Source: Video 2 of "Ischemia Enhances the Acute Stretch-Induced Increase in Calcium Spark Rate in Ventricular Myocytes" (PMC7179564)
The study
The authors isolate single ventricular myocytes from male C57BL/6J mice, keep them in normal Tyrode or simulated ischemia solution, stretch them along their axis with carbon fibers, and measure calcium sparks (local calcium release from the sarcoplasmic reticulum) or reactive oxygen species.

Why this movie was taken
It is the example cell for simulated ischemia (15 mM potassium, pH 6.5, cyanide and 2-deoxyglucose); a companion movie shows normal Tyrode. One quiescent, unpaced cell is loaded with Fluo-4 (green, brighter when calcium rises). A 10 µm-thick carbon fiber is attached at either end; one is stiff and held still, the other is compliant and is moved by a piezo translator. The protocol is baseline, stretch held for 15 s (about 10% longer sarcomeres), then release. Single view, two-dimensional confocal, acquired at 30 frames per second at about 22°C. Playback speed, stretch times in the file and scale are not given.

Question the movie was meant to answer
Does axial stretch affect the occurrence of calcium sparks in a myocyte under simulated ischemia?

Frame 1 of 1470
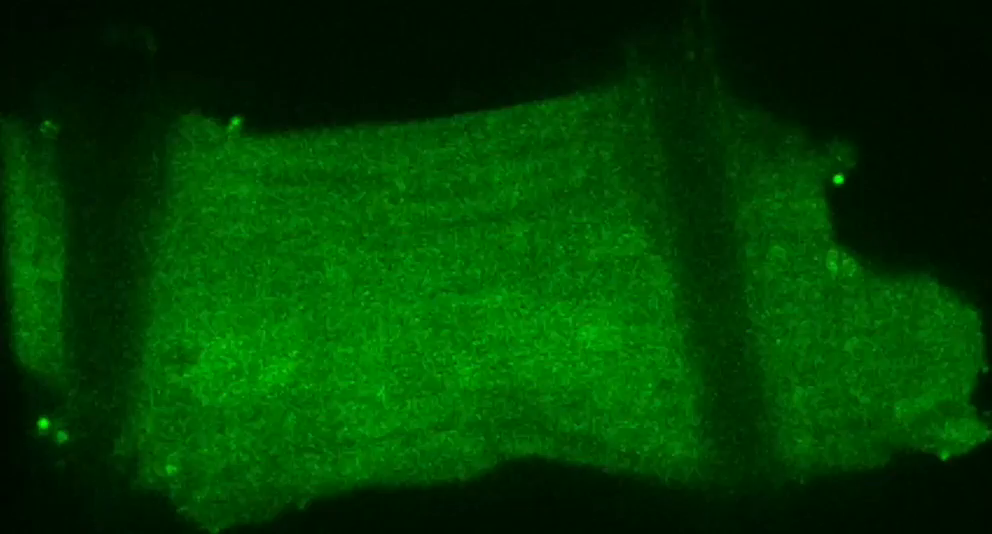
This is a single mouse ventricular myocyte, a cell packed with myofibrils and wrapped in sarcoplasmic reticulum (SR), its calcium store. In a beating heart, an action potential opens L-type calcium channels in the T-tubules; the entering calcium opens clusters of ryanodine receptors on the facing SR, and their summed release drives contraction. In an unpaced cell, a cluster sometimes opens by itself, giving a calcium spark: in other work, a spot about 2 µm wide that fades within tens of milliseconds. Here cyanide and 2-deoxyglucose block ATP production, while high potassium depolarizes the membrane and low pH acidifies the cell. The experiment asks whether pulling on this stressed cell's cytoskeleton and membrane changes how often those clusters open.

At the start, the myocyte appears at rest and intact enough to retain Fluo-4 throughout. The carbon fibers cross it near each end as dark bands, and the segment between them will bear most of the stretch. Fluo-4 signal is moderate and diffuse, with no cell-wide wave. Brighter patches low in this segment could be local calcium or uneven dye and thickness; one frame cannot separate sparks from fixed structure. The small bright beads on the margins are probably membrane blebs or debris.

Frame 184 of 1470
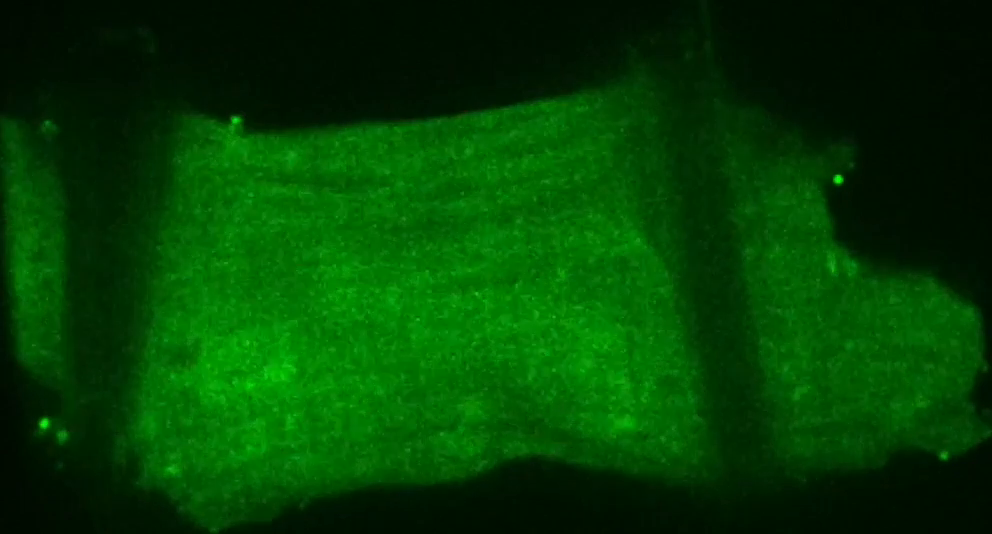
The myocyte is still at resting length, and single ryanodine receptor clusters are firing at scattered sites. Small Fluo-4 spots appear near one lateral margin, then in the opposite half of the segment and beyond the compliant or stiff fiber at the larger free end, each gone by the next view about a second later. Counted ten times a second, roughly 27 such events a second arise between the fibers. They average about a third above local background, start without warning and are almost gone a tenth of a second later, which is how calcium sparks behave. Neither fiber has moved relative to the other, so this is baseline activity, present before any stretch.

No spot grows into a wave: released calcium probably diffuses away and is bound or pumped back before neighbouring clusters are recruited. The cell therefore still has releasable SR calcium despite metabolic block. With no action potentials, these openings are probably spontaneous.

The broad bright patch near one fiber, left open earlier, persists throughout, so it is mostly fixed: perhaps a nucleus or uneven dye, with occasional sparks possible on top.

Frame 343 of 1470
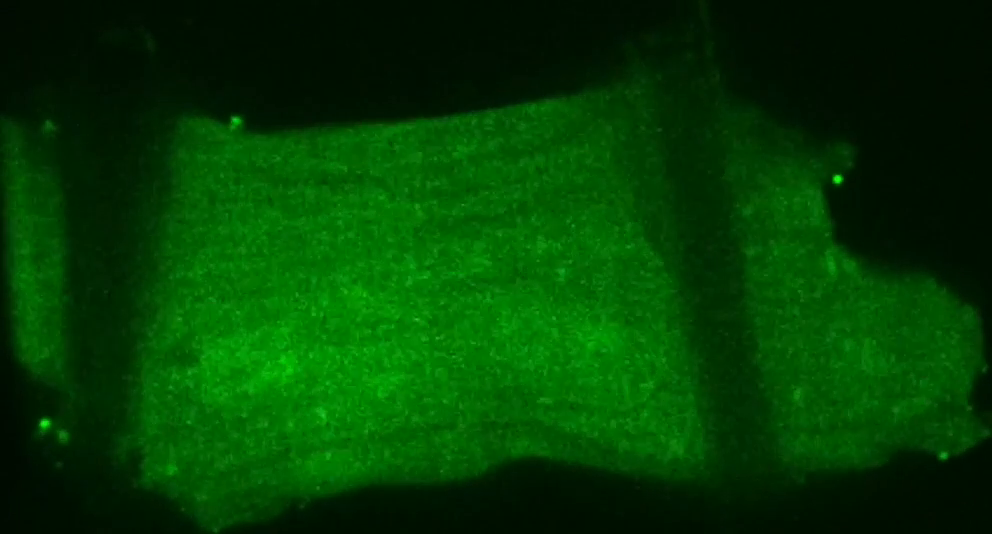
The myocyte is still in its unstretched baseline, and isolated ryanodine receptor clusters keep opening at changing sites. Small Fluo-4 spots appear at the cell's corner beside one fiber, then at separate sites within the segment, and most are gone by the next sampled view. Some of the faintest cannot be told from noise. The sites are scattered and do not spread, so each release probably ends locally, as the SR around the cluster empties, before neighbouring clusters are recruited.

The background signal shows no sustained rise, so there is no sign of calcium overload. The distance between the fibers is also unchanged. In other work, severe ATP loss locks myosin onto actin and shortens the myocyte in rigor; this cell shows no such shortening, so enough ATP probably remains to avoid it and perhaps to keep the SR calcium pump running. The bright patch near one fiber persists, which again fits fixed structure or uneven dye.

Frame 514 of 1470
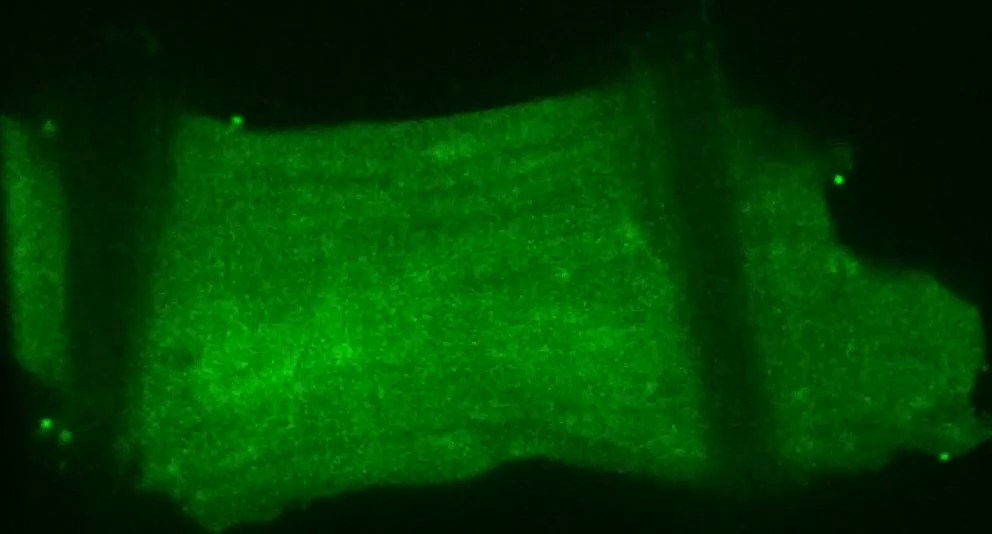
Ryanodine receptor clusters keep releasing calcium one site at a time, and the segment between the fibers keeps its length, so this is still unstretched baseline. A spark-like Fluo-4 brightening appears at the cell corner beside one fiber and is gone by the next view. Later ones appear in the interior and then near the lateral margin, at different places. This scatter suggests that clusters across the cell can open by chance, with no single damaged spot driving release.

In the current frame, a broader glow lies beside the long-standing bright patch, with a brighter point inside it. It could be calcium spreading from one release or several neighbouring clusters opening together; one view cannot tell, and no wave has formed.

The patch itself repeatedly shows a stable oval outline lengthwise in the cell, which favours a nucleus, where Fluo-4 often looks brighter in other work. With no shortening or sustained calcium rise, there is still no sign of rigor or overload.

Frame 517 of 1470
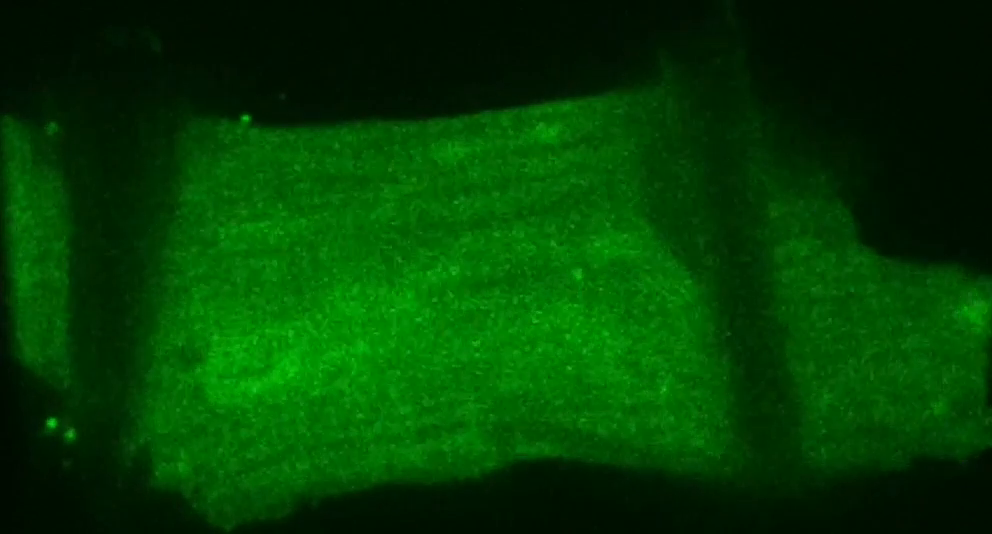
The myocyte is now being stretched along its axis, and the sarcomeres between the fibers are starting to lengthen. The fiber near the larger free end has moved outward, so it is probably the compliant, piezo-driven one. The opposite fiber follows much less, leaving the segment about 4% longer, still short of the planned stretch if sarcomeres lengthen in proportion. The pull probably loads titin and microtubules, and it tugs on T-tubules and SR.

New Fluo-4 brightenings appear near one lateral margin and at the far free end, consistent with ryanodine receptor clusters opening. The free end lies outside the stretched segment and probably bears little tension, so that release could be chance baseline activity. In other work, stretch raises spark rate quickly by microtubule-dependent NOX2 oxidant production, but a few frames cannot test that here, and movement may also shift focus. No wave has started, so release stays local during the pull.

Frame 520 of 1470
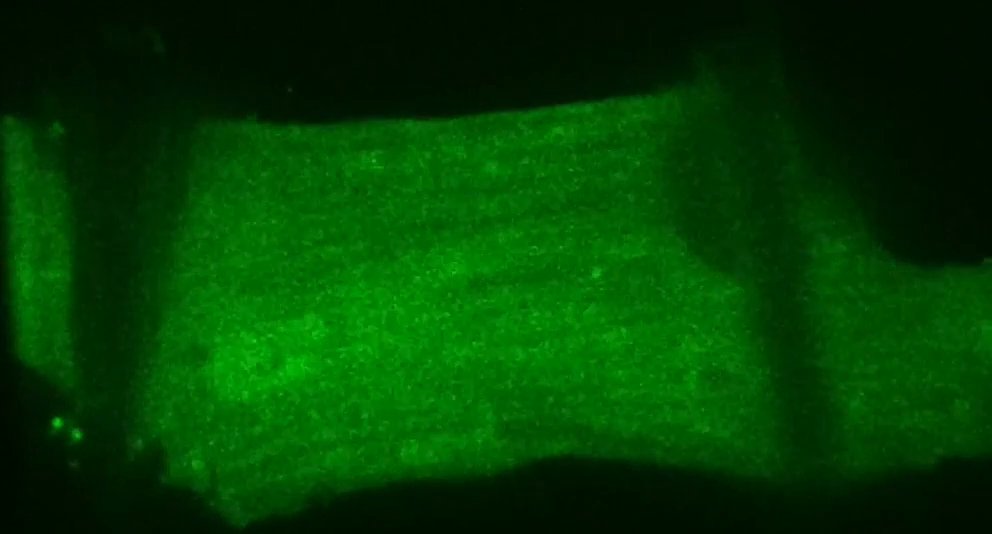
The pull continues, and the sarcomeres between the fibers are lengthening further. The driven fiber has moved outward again and the opposite one has followed only slightly, so the fibers are now roughly 10% farther apart than at rest. Cell landmarks move farther the closer they lie to the driven fiber, so the myofibrils are being strained rather than the cell simply sliding, and both attachments appear to hold. The strain is not uniform, however: landmarks inside the segment have separated by only about 5–7%, so part of the extension is being taken up near the attachments, and mid-cell sarcomeres are still short of the planned stretch.

The brightenings near the lateral margin have faded, as expected if those ryanodine receptor clusters closed and calcium diffused away or was pumped back, though focus may also have shifted. The free-end site has been carried to the edge of view, so its end cannot be judged. One interior bright point persists and travels with the cell, which suggests fixed structure rather than a spark.

Fluo-4 shows no cell-wide rise, so this strain has not triggered a wave. Any effect on spark rate remains unresolved over so few frames.

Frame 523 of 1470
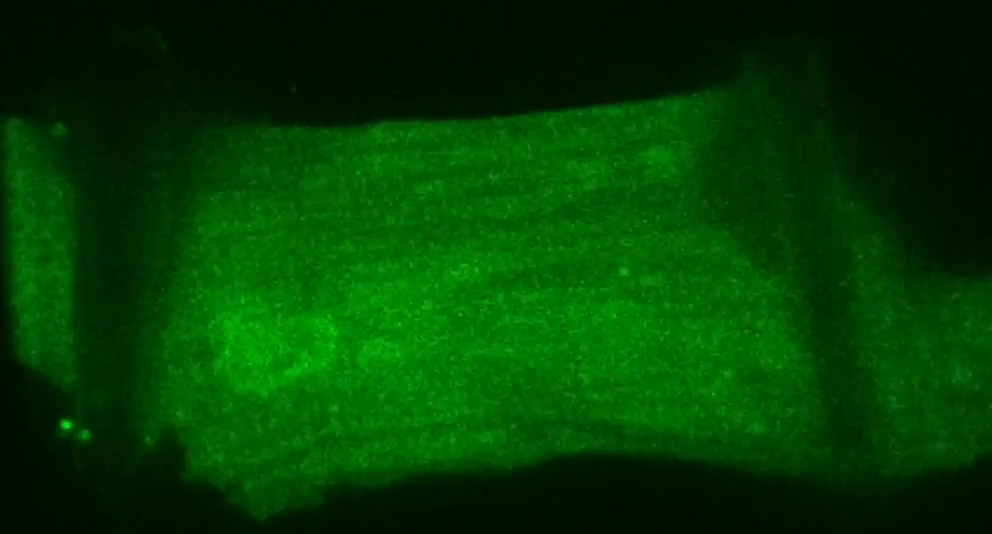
The stretch is still building, and the sarcomeres take up much of this step. The driven fiber has pulled outward again while the opposite one barely gives, so the fiber separation is now roughly 17% above rest. Landmarks move farther the closer they lie to the driven fiber: the presumed nucleus moves least, the fixed interior point more, and a feature near the driven fiber most. Roughly two thirds of the added length lies inside the segment, where landmarks are now about 9–12% farther apart than at rest, so mid-cell sarcomeres have reached about the planned stretch. The remainder lies near the two attachments, where cytoplasm is probably shearing or stretching locally under the fibers, so fiber separation overstates sarcomere strain.

Fluo-4 brightens in a small area near the lateral margin beside the driven fiber, and more faintly beside the presumed nucleus. These are candidate ryanodine receptor openings in a strained region, though tissue moving into focus could mimic them. The presumed nucleus now shows a clearer ring-like lobe, which a focus shift could also explain. No wave follows, so any release stays local.

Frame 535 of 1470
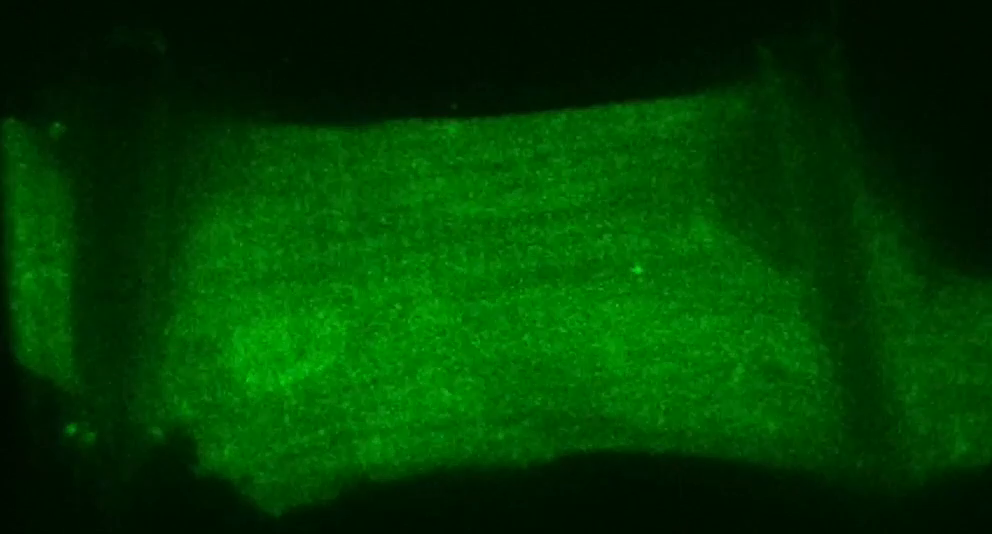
The pull is ending and the myocyte is entering the held stretch. The driven fiber and cell landmarks make most of their remaining move at once, then slow almost to a stop, with the fibers about 20% farther apart than at rest. The presumed nucleus moves nearly as far as the fixed interior point, so mid-cell sarcomeres gain only one or two percent more, reaching about 11–14% strain. More than half of this last extension falls near the attachments, where the cell probably shears or yields under the fibers.

Ryanodine receptor clusters keep opening as motion dies away. Fluo-4 brightens briefly beside the stiff fiber, at two nearby but different spots, then in the interior and near the lateral margin; most of these sites have faded by now. The later ones occur when the cell is nearly still, so a focus shift explains them less well than the earlier candidates. Several sites in a few views is what the resting cell also showed, since it fired two or three sparks in every tenth of a second, so these openings are no evidence that the pull raised the spark rate. No wave forms, so release remains local under tension.

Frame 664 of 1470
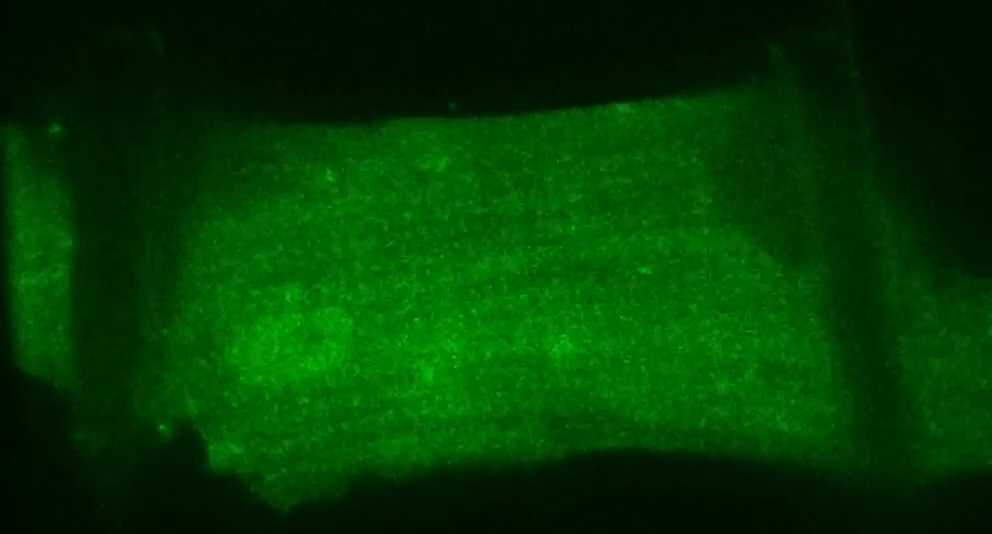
The myocyte is now held under stretch, and its ryanodine receptor clusters keep firing at many separate sites. The driven fiber creeps outward slightly, to about 22% extra fiber separation, and then the cell is almost still, so tissue moving into focus no longer readily explains new Fluo-4 spots. They appear beside the presumed nucleus, then on its rim, then deeper in the segment and near the driven fiber. Several sites are bright together in the current frame, including two near one lateral margin and two in the interior.

That may look busy, but counts say otherwise. The first seconds of the hold give about 27–29 sparks a second between the fibers, within the scatter of the unstretched cell, and the sparks are no brighter or wider. In a model built on X-ROS signaling, stretch raises spark frequency about 1.7-fold to twofold (PMC8152234); a change that large is not present here, and a few percent could not be resolved. One interior neighbourhood brightens in successive views at slightly different spots, probably adjacent clusters opening in turn.

No wave or sustained rise follows, so release still ends locally. The presumed nucleus keeps its ring-like lobe, which supports fixed structure there.

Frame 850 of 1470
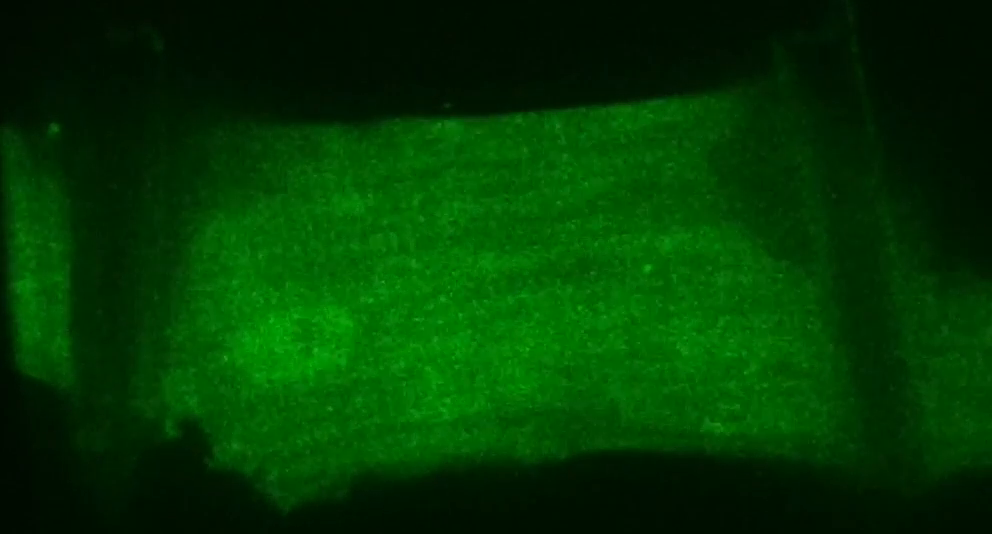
The myocyte stays at its stretched length, and its ryanodine receptor clusters keep opening singly at an unchanged pace, still close to 27 sparks a second between the fibers. The four sites active in the previous view are all dark a second later. New Fluo-4 spots then appear in the interior and toward the ragged margin, next near the opposite margin on the driven-fiber side, then mid-cell. After that only a faint, broad glow shows in the interior, probably a spark that is decaying or out of focus. The current view has no clear interior spark, only one near a margin by the driven fiber, but quiet moments like this also occur by chance at a steady rate.

Both fibers hold their spacing to within about 2%, so changing length does not explain these spots. With no rise on stretching and no fall afterwards, there is no sign of a transient response in this cell, nor of the SR running down.

The fixed interior point glows in every view, confirming it is not a spark. Background Fluo-4 shows no sustained rise, so calcium removal still keeps pace with release.

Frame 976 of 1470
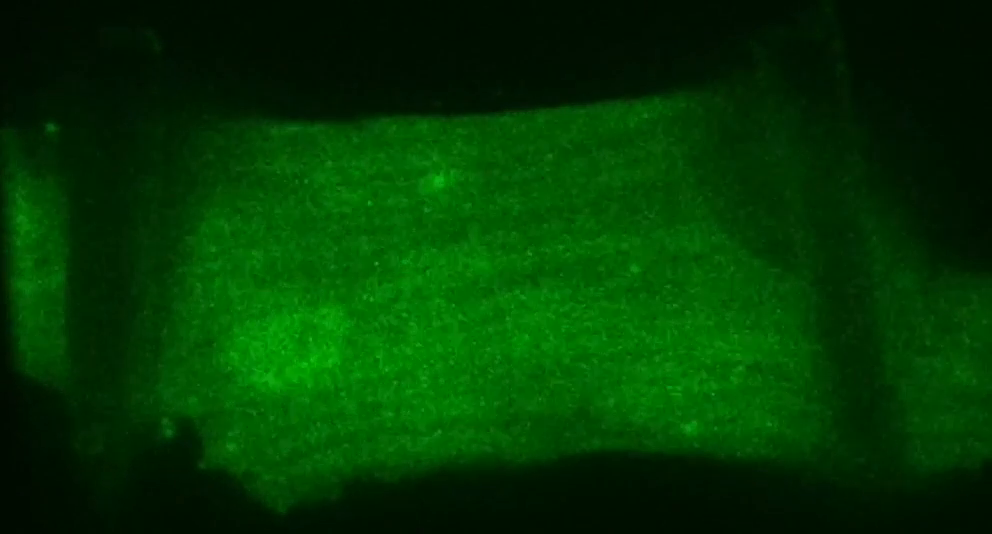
The myocyte has reached the end of its hold, and the stretch is now being released. The driven fiber has begun moving back toward its partner, while the stiff fiber recoils slightly the other way. Between them, cell landmarks shift more the closer they lie to the driven fiber, so the sarcomeres are shortening, probably by elastic recoil of titin and other strained elements. Only a small part of the extension is recovered so far, about 3 of 24 percent in fiber separation.

Until this last step the fibers kept their spacing and ryanodine receptor clusters kept firing at about the resting rate: brief Fluo-4 spots near one margin and mid-cell, then at the stiff-fiber free end, then near the driven fiber. Activity therefore does not fade late in the hold, so there is no stretch response here to adapt.

As release starts, a compact spark-like spot appears in the interior, with a smaller one near the opposite margin, close to an earlier weak candidate. Motion could have shifted focus, so neither can be attributed to unloading. No wave forms.

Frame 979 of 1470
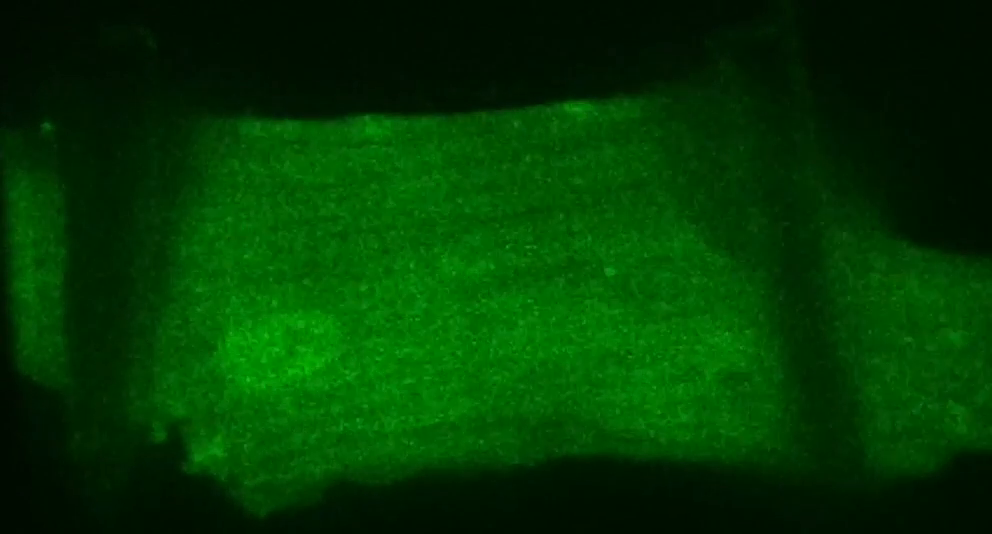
The myocyte is shortening quickly as its stretch is released, and about a third of the remaining excess length comes off in this step. The driven fiber has moved well back toward the stiff one, which barely shifts, so the segment is roughly 5–6% shorter than in the previous view. The presumed nucleus moves only a little, the fixed interior point more, and the driven fiber most. That gradient means mid-cell sarcomeres are giving back length, not just the attachments, probably through titin recoil.

The compact interior spot and the smaller one near the opposite margin are gone, even allowing for the recoil, which fits ryanodine receptor release ending and calcium dispersing. Two new Fluo-4 brightenings lie along one lateral margin, candidate releases from clusters near the surface. The presumed nucleus's outline has also changed, so focus is probably shifting and could have produced them. A spot at the free end has just come back into view, so its start cannot be judged. No wave accompanies the unloading.

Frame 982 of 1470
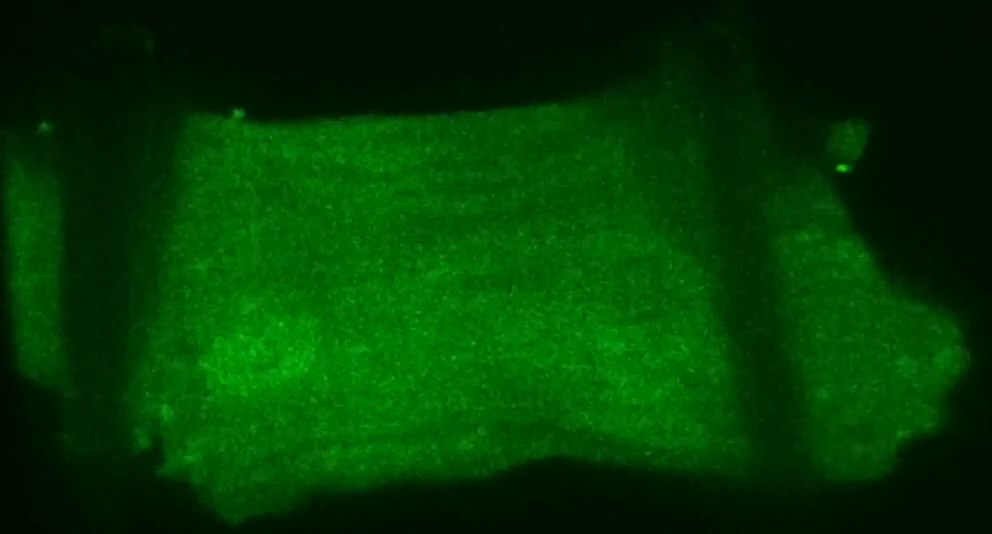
The myocyte keeps recoiling, and its sarcomeres give back another large share of the imposed length: the driven fiber moves well back toward the stiff one, which gives only slightly, and the segment loses roughly a further 7%, the largest step of the release. The presumed nucleus moves less than the driven fiber but more than the stiff one, so the segment itself is shortening, probably through passive recoil of titin as the fiber is brought back. No calcium wave accompanies this, so there is no sign that active contraction drives it.

The two margin brightenings have gone. Ryanodine receptor release may have ended there, but beads on the cell margin and beside the free end have reappeared, so the focal plane is shifting and sparks during recoil remain doubtful. The free end is now in view, with a soft Fluo-4 glow at its tip whose start was missed. No clear new interior spark appears.

